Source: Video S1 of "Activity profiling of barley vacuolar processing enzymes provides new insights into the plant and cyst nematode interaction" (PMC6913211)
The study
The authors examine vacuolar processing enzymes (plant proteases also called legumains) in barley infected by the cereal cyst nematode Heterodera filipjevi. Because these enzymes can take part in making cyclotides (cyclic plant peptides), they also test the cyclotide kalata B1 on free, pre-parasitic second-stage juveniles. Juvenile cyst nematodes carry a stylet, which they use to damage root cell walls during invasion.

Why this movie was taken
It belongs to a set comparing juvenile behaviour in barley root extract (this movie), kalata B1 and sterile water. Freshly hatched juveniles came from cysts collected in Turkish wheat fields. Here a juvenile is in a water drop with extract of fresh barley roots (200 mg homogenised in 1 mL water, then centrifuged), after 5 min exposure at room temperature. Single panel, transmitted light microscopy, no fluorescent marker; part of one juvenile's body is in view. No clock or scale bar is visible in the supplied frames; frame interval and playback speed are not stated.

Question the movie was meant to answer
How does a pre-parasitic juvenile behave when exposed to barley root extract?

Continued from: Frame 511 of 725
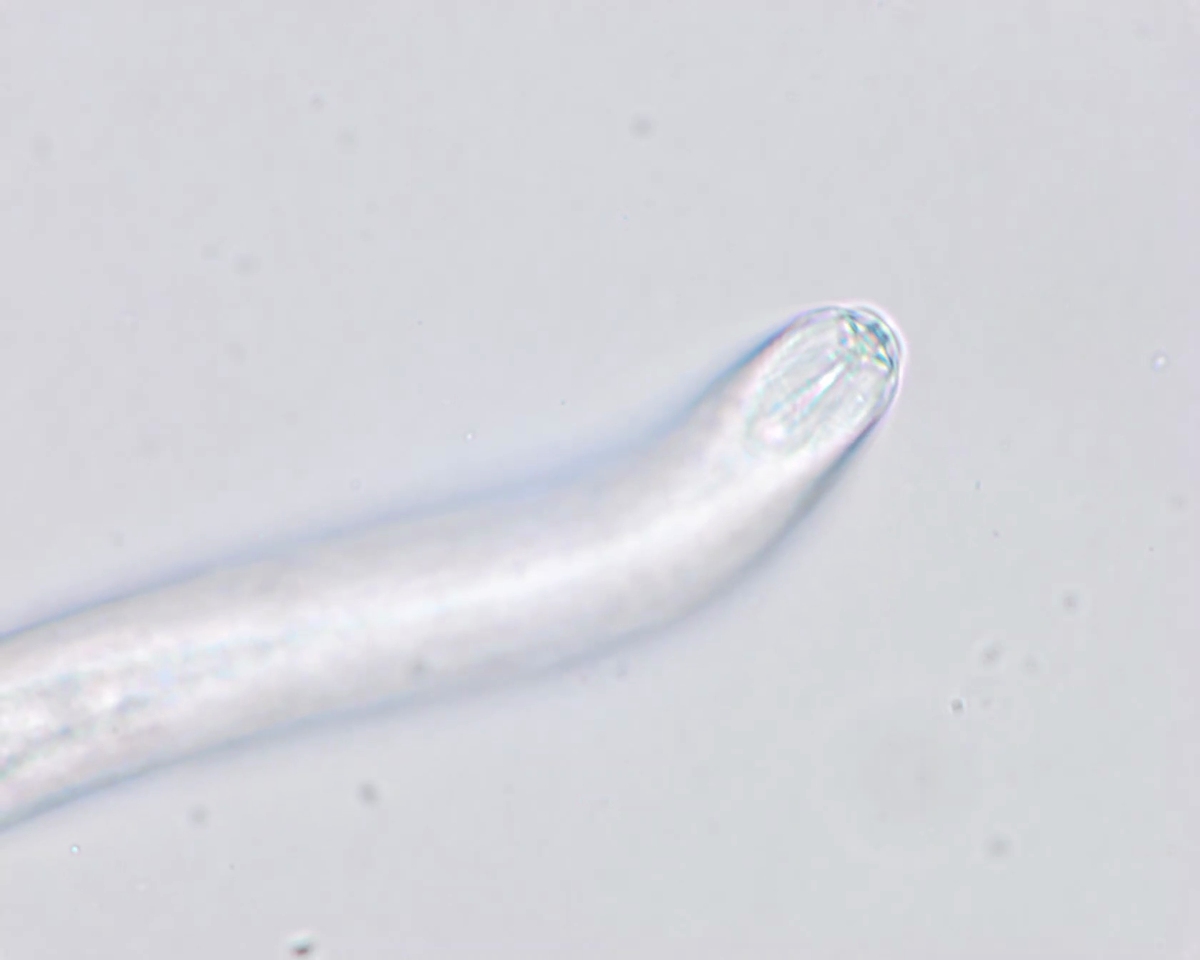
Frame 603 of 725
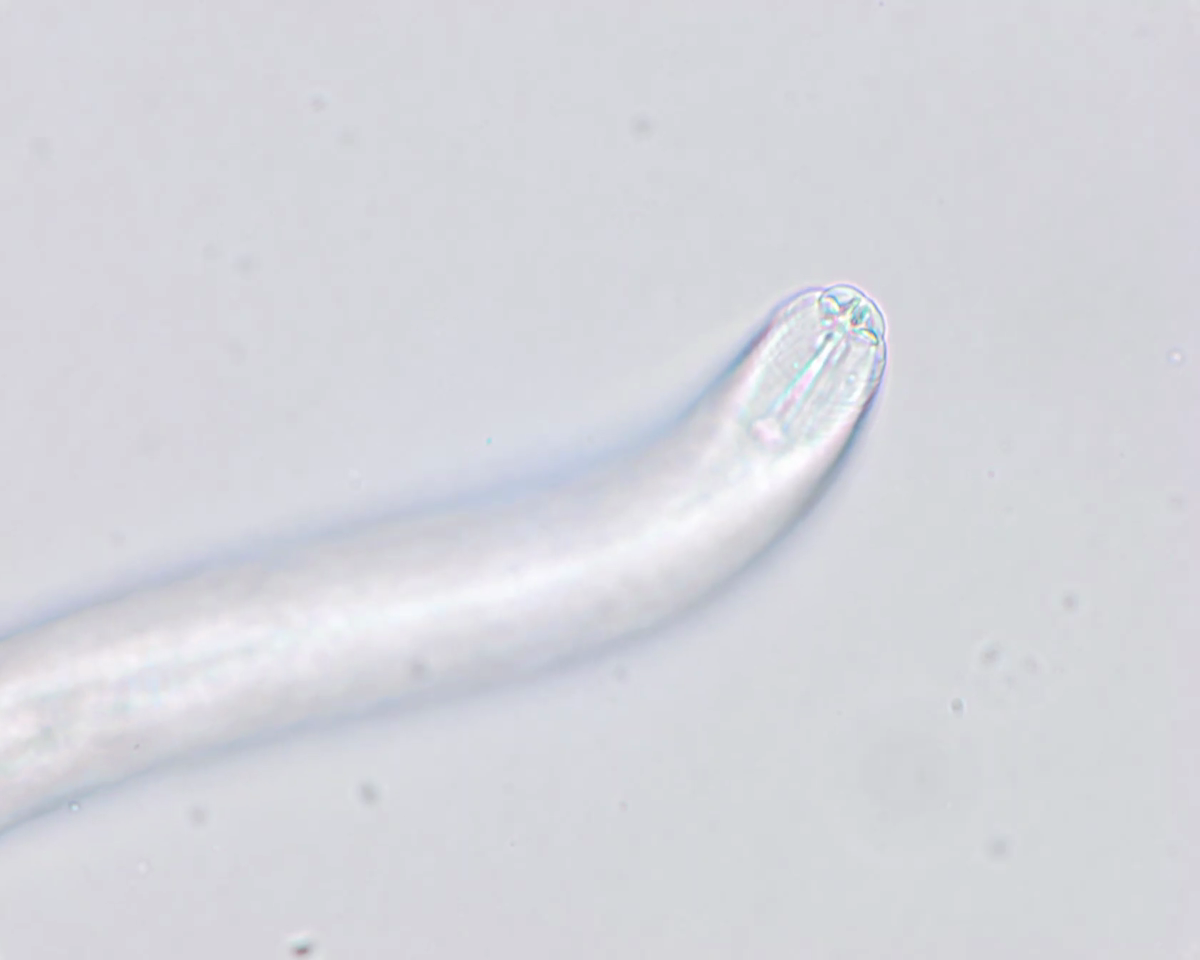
The juvenile makes one large stylet thrust after its long pause, different in kind from the earlier rhythmic strokes. The knobs advance steadily over about 12 frames, by roughly 15 to 20 percent of their distance from the lips, about twice the earlier stroke. A dark tip projects plainly beyond the mouth, then knobs and tip return within about six frames and the lip outline is smooth again. Tip and knobs move in step, so this is the spear and not a passing particle or a secreted droplet. Slow advance and faster return fit protractors contracting strongly and then letting stretched tissue pull the stylet home. No other stroke occurs in the interval, so the former rhythm has not resumed.

The head turns roughly another 10 degrees, mostly around the edges of the interval, while the trunk shifts little. This deepens the neck curve slightly; passive recoil toward a straight posture would not readily do that, favouring active neck-muscle tone. The lip framework now shows as a distinct cap ahead of the retracted stylet. No secretion is visible, and this animal alone cannot tie the thrust to the extract.

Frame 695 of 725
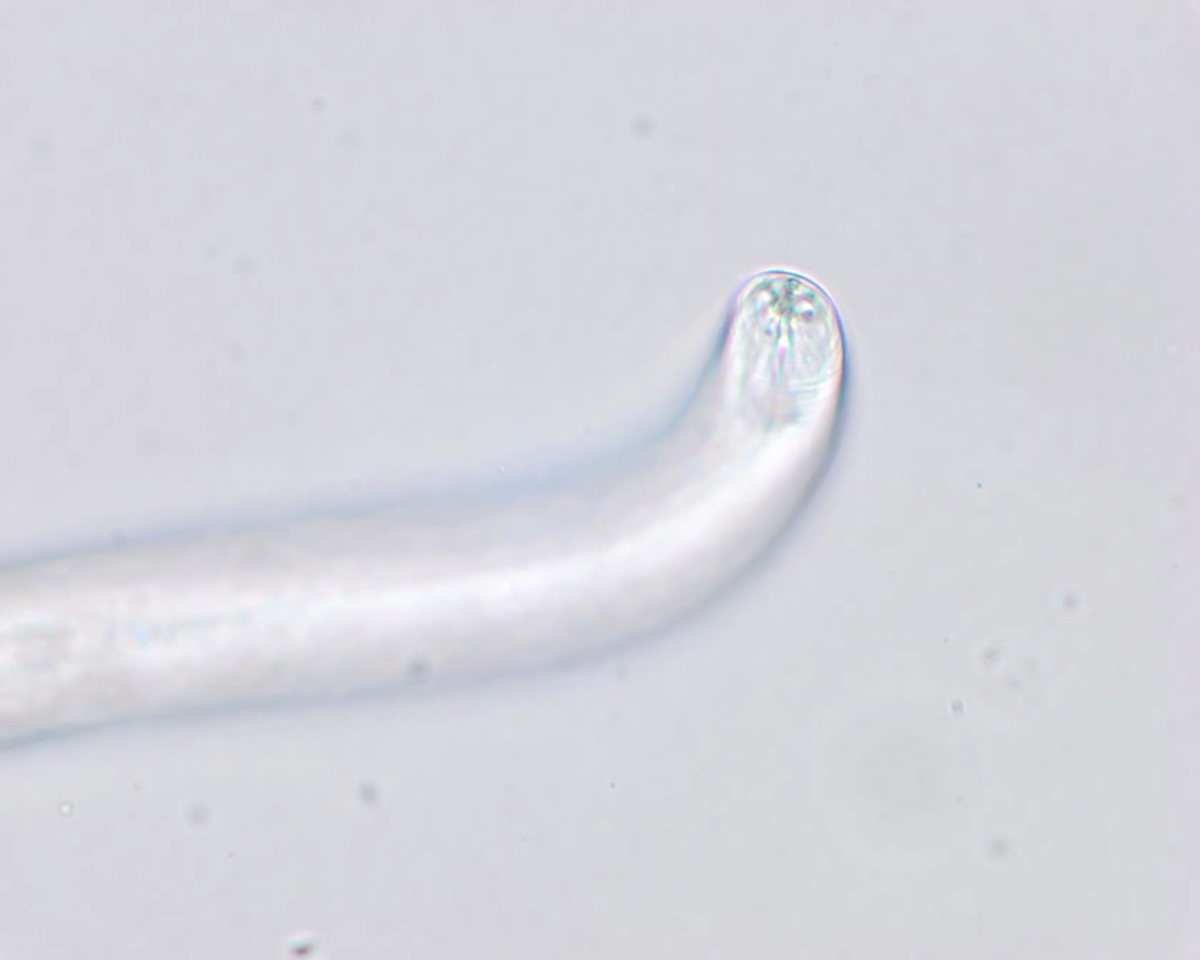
The juvenile bends its neck much more strongly, the clearest body-wall muscle action so far. After little change early on, the head swings roughly 30 to 35 degrees further into the existing curve, while the trunk tilts several degrees the opposite way, mostly late in the interval. Nearby specks barely move, and drift or stage motion could not turn two body regions in opposite senses. Muscles on the inner side of the neck have probably shortened against the pressurised cuticle. The trunk's counter-tilt may be a mechanical reaction in open fluid, or movement of the unseen rear. Increasing curvature makes passive straightening a poor explanation. The turn resembles slow exploratory head movement, but no travelling wave is evident.

The stylet shows no clear thrust. Its knobs blur and its shaft looks shorter as the lip struts open into a star again, which fits the head tilting or rolling. The lip outline ends smooth, with no tip or secretion visible, although brief probes could be missed.

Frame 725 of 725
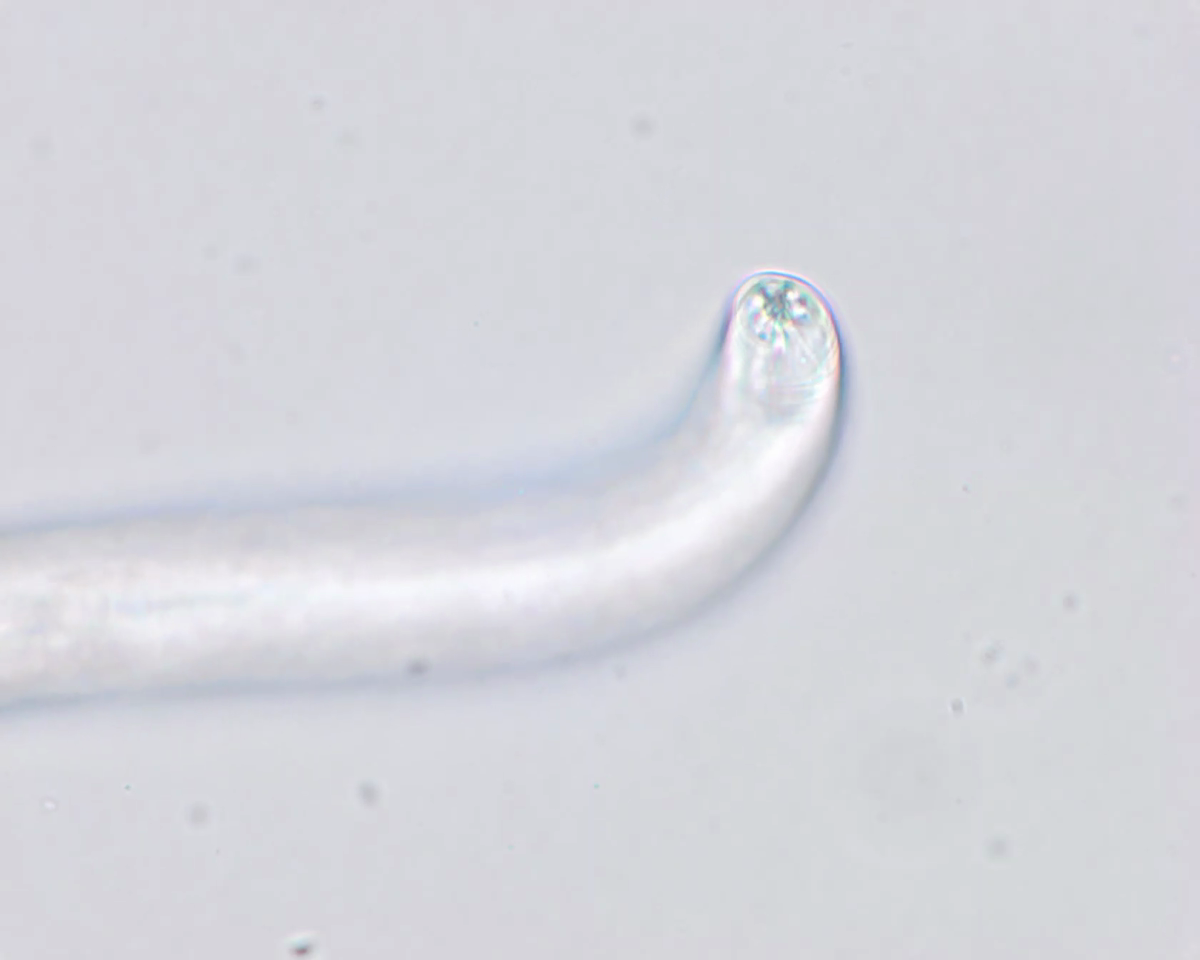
The juvenile holds its strongly bent neck while the trunk continues its slow counter-tilt, so the flexed posture is sustained to the end of the movie. The trunk behind the neck swings another 3 to 4 degrees, mostly in the second half of the interval, while the lips stay almost in place. Because one end moves and the other does not, drift is a poor explanation. Tonic contraction along the inner side of the neck, with movement of the unseen rear, probably produces this.

The head also seems to tip further toward or away from the viewer: the lip framework opens more fully into a star and the stylet shaft fades, as foreshortening would cause. No tip or secretion is visible, but the knobs are no longer resolved, so a shallow thrust could be hidden.

Overall, this juvenile in root extract first thrusts its stylet rhythmically for nearly half the movie, then largely stops and turns its head instead, with only three further thrusts seen. One animal cannot show whether the extract stimulates either behaviour.

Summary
A non-feeding *H. filipjevi* juvenile must find and enter a root using two motor systems. Body-wall muscles bend it against a pressurised cuticle, and protractor muscles push out the stylet, which recoils when they relax. Times are frame numbers, as the frame interval is unknown. From frame 1 to about 343 the stylet thrust rhythmically, about once every 12 frames, making about 29 strokes. In each, the knobs moved forward by roughly a tenth of their distance from the lips, and once the lips came into focus (from about 131) the tip could be seen to emerge briefly. During this time the head turned slowly one way. Sideways movement of the whole animal at 237–251 and 321–351 was drift or stage movement, because suspended specks moved as far. The rhythm stopped at about 345. Two more strokes came at 383 and 391–395, and one larger stroke, about twice the usual size, at 553–563. From about 385 the head swung back the opposite way, by roughly 60 degrees up to 511, and the neck then bent strongly and held that bend to 725. I saw no travelling body wave and identified no secretion.

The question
The movie answers largely for this one animal. After five minutes in barley root extract, the juvenile is alive and active, with an intact outline and no visible damage. It thrusts its stylet rhythmically without touching a root (frames 1–343), then makes three further thrusts (383, 391–395, 553–563) while turning its head. Brief thrusts after about 650, when the stylet is foreshortened, could be hidden. In the companion movies the water juvenile (every sixth frame checked) and the kalata B1 juvenile (every fourth) turned their heads, but I saw no stylet tip beyond the lips in either, although the lips were sometimes out of focus. That agrees with extract stimulating thrusting, and tomato root exudate is reported to induce it in root-knot juveniles (PMC3380895). It does not prove it: each movie follows one animal, without its behaviour before exposure. Rates per second cannot be calculated.

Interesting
The stylet may be driven by a rhythm generator that runs separately from posture. Strokes were similar in size and averaged 12 frames apart through slow head turning and stage drift. In *Globodera pallida*, serotonin drives rhythmic thrusting, which juveniles need to enter roots (PMC7556481); the same control here is a guess. Confidence in the rhythm is high, but each cycle holds only about four distinct images, so the true rate and peak stroke are uncertain. Faster imaging, with and without serotonin blockers, would test it.

The juvenile may switch between probing and large turns. Steady thrusting accompanied only slow turning, and no thrust was seen during most of the large turn (397–511). The rhythm also stopped just as the stage was moved (345–351), so a jolt could have interrupted it. Confidence is low; scoring knob position and head angle in undisturbed juveniles would separate these.

Withdrawal may be passive recoil. In the large stroke the stylet advanced over about 12 frames and returned in about six (549–567), as expected if contraction is gradual and stretched tissue pulls it home. Confidence is low to moderate from one stroke; high-speed imaging of a held juvenile could measure both phases.

